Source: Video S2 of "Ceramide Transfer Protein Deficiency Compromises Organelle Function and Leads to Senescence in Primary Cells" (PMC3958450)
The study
CERT is a cytosolic protein that carries the lipid ceramide from the endoplasmic reticulum (ER), where it is made, to the Golgi complex. The authors derive primary mouse embryonic fibroblasts (MEFs) from CERT-deficient embryos (Cert gt/gt) and from wild-type siblings (Cert +/+), grow them in 3% oxygen, and examine their sphingolipids and organelles.

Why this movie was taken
It is part of the examination of the ER. It shows late-passage (P5) Cert gt/gt MEFs, live, stained with ER-Tracker Green, a dye that labels the ER (green on black). A companion movie, Video S1, shows Cert +/+ cells stained the same way. There is one panel, a small field of 235 by 226 pixels, with no printed clock or scale bar. The file has 10 frames and imaging covered about 5 min; the exact frame interval and the scale are not given.

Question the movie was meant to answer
What does the ER look like in cells lacking CERT, and how does its arrangement behave over a few minutes?

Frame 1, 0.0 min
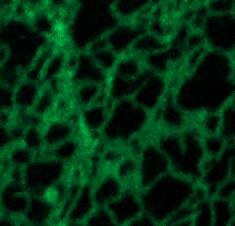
The ER in this thin part of a fibroblast is one continuous membrane system, probably sampled here within a single cell. ER-Tracker Green marks its membranes as narrow tubules meeting at three-way junctions, and as broader patches that could be sheets or tubules packed too tightly to resolve. In other cells, reticulons and related proteins curve the tubules, atlastins fuse them at junctions, and motors and growing microtubules pull out new ones, so meshes open and close within seconds to minutes.

The ER also makes ceramide, which CERT normally carries to the trans-Golgi to become sphingomyelin. Without CERT, ceramide may accumulate in ER membranes and alter their shape or mobility; this movie tests that over about 5 min.

At the start, the ER is still a connected network rather than fragments. Wide, thick-looking stretches run between unevenly sized meshes, and one tubule seems to end blindly inside a large mesh. The unlabelled gaps are most likely cytosol and other organelles, such as mitochondria, though some rounder ones could be vacuoles or swollen lumen. The broad stretches might reflect dilated or sheet-like ER, but attributing that to CERT loss requires the wild-type movie, and one frame says nothing about motion.

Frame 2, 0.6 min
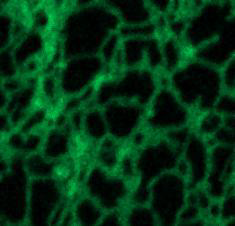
The ER in this CERT-deficient fibroblast is remodelling fast: within about half a minute most meshes have changed shape, yet the membranes remain one connected network. Losing CERT has therefore not frozen or fragmented the ER here. The dense tract near one side persists only in outline, as its fine branches rearrange. Beside it, a faint, thin tubule now spans a large opening. Two blunt-ended tubules project into other openings, a longer one from a bright junction and a shorter one inside a central mesh; each could be growing or retracting. The blind tubule seen at the start can no longer be identified with confidence.

Motor-driven pulling, growth on microtubule tips, atlastin-mediated fusion and sliding of junctions probably drive these changes, but the frames are too far apart to separate them. Slight drift or refocusing may add to the turnover, although the altered mesh connections do not fit a simple shift. Such reshaping makes most dark gaps likelier to be cytosol than fixed vacuoles, without ruling out organelles. The pace is not extreme for a cultured cell: in COS7 cells the ER network rearranges on a timescale of about 35 s (PMC11494354).

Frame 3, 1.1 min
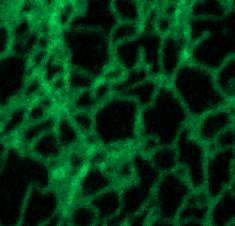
The ER keeps exchanging tubules and local membrane density without losing its overall continuity, so its meshes both open and subdivide in this CERT-deficient cell. Near the middle, two adjacent meshes are replaced by one large polygon, while membrane fills much of the area beneath it. Just above, thin oblique tubules now divide a formerly open, bean-shaped mesh. The dense tract has reorganised into a hub with radiating tubules, suggesting that membrane is redistributed through the connected network, although dense tubules and sheets still cannot be distinguished.

Near the bottom, below the hub, a partition is lost and the openings it separated join into one large space, leaving a neighbouring tubule with little visible attachment at its upper end; junction release or retraction would explain this, but an out-of-focus connection could too. Both blunt tubules persist at similar lengths, so they are probably tethered or paused rather than steadily growing or retracting. Several large meshes beside the longer one remain recognisable, showing that turnover is uneven. Whether losing CERT alters that balance remains unknown.

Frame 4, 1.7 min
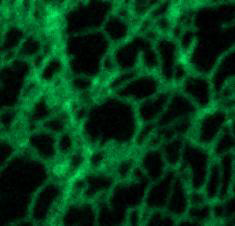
The ER of this CERT-deficient cell subdivides meshes beside and below the central polygon while merging others beyond them. Thin tubules now cross the formerly open mesh beside the polygon, and new partitions split at least two elongated meshes farther along that side. One large mesh nearby has narrowed markedly. Toward the upper edge the reverse happens: a partition lets go, two openings become one wide space, and a short free tip remains on its far side, which fits release or retraction. The slower turnover noted earlier on that side was therefore temporary. Tubule extension followed by atlastin-mediated fusion could add partitions, although tubules sliding along existing ones, or rising into focus, would look similar.

The longer blunt tubule, on the bright junction, now looks shorter and more upright, so it was paused at most; retraction or pivoting about its base both fit. The shorter one, in the central mesh, still stands. The poorly attached tubule near the bottom seems to have been replaced by a curved one joined to the network, perhaps through reattachment. The hub has lost its radiating form and become a broader patch around a few gaps, while the central polygon persists and widens. The ER thus still exchanges membrane between compact and open regions without fragmenting.

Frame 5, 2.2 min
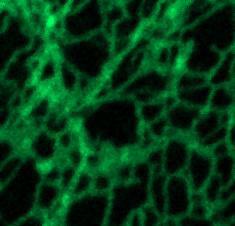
The ER of this CERT-deficient cell gathers membrane into a long, nearly straight tract running obliquely from the upper edge to the dense region above the central polygon, where a curved, branching border lay before. Neighbouring tubules run roughly parallel to it, so microtubules probably align or bundle them, or tension straightens them; microtubules are not labelled here, and a rise into focus could contribute.

Beside the tract, the mesh that held the shorter, central blunt tubule is squeezed into a slanted slit. Its free tip is gone, and broader membrane fills much of that area, which fits fusion with the opposite wall or absorption into a patch better than simple retraction. The other blunt tubule, on the bright junction nearby, persists as a short stub.

The patch beneath the central polygon extends sideways, while meshes near the bottom enlarge as partitions disappear. Opening and subdivision thus coexist, as in the last interval. The central polygon itself still persists, showing that stable regions sit beside rapidly changing ones.

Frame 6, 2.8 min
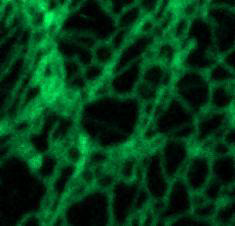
The ER of this CERT-deficient cell condenses membrane on one flank while repartitioning its open regions. The dense area left of the central polygon becomes a compact, brighter patch, and a gap opens just below it. This suggests local membrane gathering, although sheet formation, tubule crowding or a rise into focus would look alike.

Above the oblique tract, new tubules divide a large open mesh into several small ones, and another crosses the wide opening at the upper right. Elsewhere partitions vanish: two stacked meshes right of centre become one rounded mesh, and two near the lower left join. Fusion and junction loss or sliding thus probably run side by side.

The tract persists, so its alignment was not momentary, but its lower end now joins the dense patch less directly. The central polygon also persists, perhaps crossed by a very faint tubule. The stub on the bright junction is still there, consistent with a tethered or paused tip.

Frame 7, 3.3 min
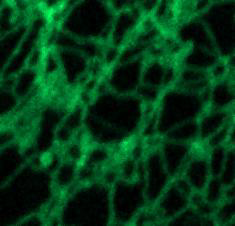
The ER of this CERT-deficient cell spreads out its densest membrane again: the compact patch left of the central polygon becomes dimmer and broader, returning to about its brightness at 2.2 min, and is continuous with an extended area below it. The gathering noted last time was therefore reversible, as expected if crowded tubules or a small sheet loosen into the network, though a focus change could contribute. The gap beneath lengthens into a slit. Beside it, a bright, rounded ER-Tracker-positive body shifts inward; a similar body can be followed there in every frame since 0.6 min, so it is probably one lasting structure, perhaps a membrane knot or local swelling, that travels with the network.

Right of centre, the recently formed rounded mesh is reduced to narrow slits while the mesh below expands, so their shared border has probably slid or been replaced. Above the tract, several small meshes give way to a larger one. The faint tubule across the central polygon stays visible in the same place, making it likelier to be real. The tract and the stub persist, so stable elements still coexist with fast exchange.

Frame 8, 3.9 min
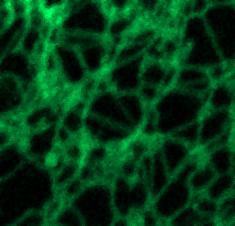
The ER of this CERT-deficient cell now partitions even its most stable opening. The faint tubule across the central polygon becomes distinct, confirming it as real, and a second thin tubule crosses beside it, the two converging toward the lower right border. New tubules fusing with the far wall, or branch points sliding along that border, would both produce this fan; a slight focus change could also sharpen it. The polygon's outline holds, so a lasting border does not mean an inactive mesh.

Membrane also bridges the slit below the dense patch, splitting it in two, while a tubule divides the mesh above the oblique tract. On the far left, narrow parallel openings give way to rounder ones, suggesting that local alignment relaxed. The tract's upper part broadens into patchy membrane, so its straightness was temporary. The long-lived stub is now dim and short, consistent with retraction, and the openings it nearly separated join. The bright rounded body persists, favouring a discrete structure over a passing crowding of tubules.

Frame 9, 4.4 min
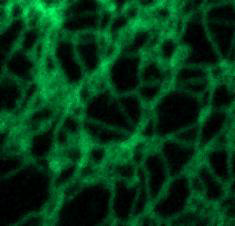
The ER of this CERT-deficient cell keeps its new partitions and redraws only some of the borders around them; its membrane pattern changes less than in any earlier interval. Both tubules crossing the central polygon persist, the lower one now more distinct, so they are probably anchored at both ends, as fusion would leave them. Just above, the neighbouring mesh becomes larger and rounder as the thin oblique tubules along its upper border give way to a shorter bridge. Junction sliding or tubule merging, followed by membrane tension smoothing the border, would explain this.

Toward the upper right, a thin tubule now crosses the large opening, whereas at the bottom a partition disappears and the widest mesh there expands. The fading stub is replaced by a broad, blunt knob at its base, consistent with its membrane being drawn back into the junction. The bright rounded body stands out less as surrounding membrane closes around it, much as when it lay embedded between 0.6 and 1.7 min, so it is probably still the same structure, although a focus change could also soften its edge.

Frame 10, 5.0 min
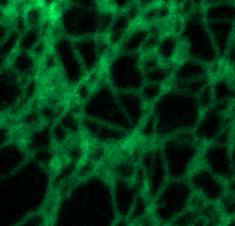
The ER of this CERT-deficient cell ends the movie still connected and still exchanging borders, but at its slowest pace so far. The two tubules inside the central polygon hold their converging arrangement for another interval, which supports attachment at both ends, while the mesh above keeps most of its outline. Around them, a partition near the upper edge disappears, leaving one larger opening, and thin tubules now subdivide an elongated mesh below and right of the polygon. Beneath the polygon, membrane covers a small gap and the patch looks more continuous, as a spreading sheet or crowding tubules would; the widest opening near the bottom enlarges again. On the left, the dense patch persists and the gaps below it shrink.

Over 5 min, durable anchors thus coexist with tubule turnover that declines steadily: the first intervals redrew most meshes, the last leaves most in place. CERT loss has not abolished ER remodelling or fragmented this region. The wild-type companion rearranges much less from frame to frame, even in its tubular periphery, so this ER is the more mobile of the two fields. One field per genotype, from differently organised cell regions, cannot assign that to CERT. Thick-looking stretches could still reflect ceramide-related swelling, sheets or crowded tubules.

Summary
The ER of this CERT-deficient fibroblast works as one connected membrane network that is continually rebuilt, quickly at first and more slowly later. In other cells, motors and microtubule tips pull tubules out, atlastins fuse them, and membrane tension slides junctions and closes loops (PMC11494354). Intervals of about half a minute cannot separate these steps here. By 1.1 min, most early meshes have been redrawn and the dense tract has become a branching hub. An oblique tract of roughly parallel membranes forms by 2.2 min and loosens by 3.9 min. On the left, membrane condenses into a compact patch at 2.8 min and has spread again by 3.3 min, so local membrane density is reversible. The central polygon is the most durable opening: it forms by 1.1 min, is faintly crossed at 2.8 min, clearly divided by two tubules at 3.9 min, and still divided at 5.0 min. Openings near the bottom enlarge, yet the total open area stays at about a third of the field, so membrane is redistributed rather than lost. Exchange never stops, without fragmentation, but each later interval tends to keep more of the pattern.

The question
Largely answered for this cell. Without CERT, this ER is a continuous, uneven network of fine tubules, thick-looking stretches and dense patches around meshes of very different sizes. It stays mobile: meshes split, merge and change shape, while some borders last for minutes. The wild-type movie (Video S1) shows a cell edge, part of a nucleus and dense ER beside a tubular periphery. Even in that periphery, local pattern similarity between frames is 0.92 to 0.96, against 0.45 rising to 0.84 here. The mutant ER is thus clearly the more mobile, which agrees with the authors' caption; their description of it as flatter cannot be tested in one plane. The mutant's early pace is nevertheless ordinary for cultured cells (about 35 s rearrangement time in COS7, PMC11494354), so the wild-type field may be unusually still. Isolated tubules look about equally wide in both movies, though few could be measured in wild type and equal scale is assumed. The thick stretches would fit ER dilation, described in CERT-mutant embryos, but sheets or crowded tubules would look the same. Matched cell regions, more cells and earlier passages are needed.

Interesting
1. Remodelling slows steadily over 5 min here but not in wild type. Recovery from handling, dye or light effects, focus settling on a denser layer, or uneven frame spacing could explain it. The trend is clear, its cause is not. Varying light dose and waiting before imaging would test it.

2. Two thin tubules persist inside the polygon and converge on one border (3.9 to 5.0 min). They may share an anchor, such as a microtubule or organelle contact. Faster imaging with labelled microtubules and atlastin would test this.

3. An opening near the bottom roughly doubles in visible area (2.2 to 5.0 min) and becomes smooth-edged. Membrane tension after partition loss could explain this, as could an organelle pushing the ER aside; cytosolic, lysosomal and mitochondrial markers would distinguish these.

4. A bright rounded body can be followed from 0.6 to 5.0 min, usually beside the dense membrane; one at 0.0 min may be the same. It could be a membrane whorl or a swollen cisterna. Similar bodies occur in the wild-type movie, so they are probably not specific to CERT loss. Luminal and membrane ER markers with correlative electron microscopy would show what they are.

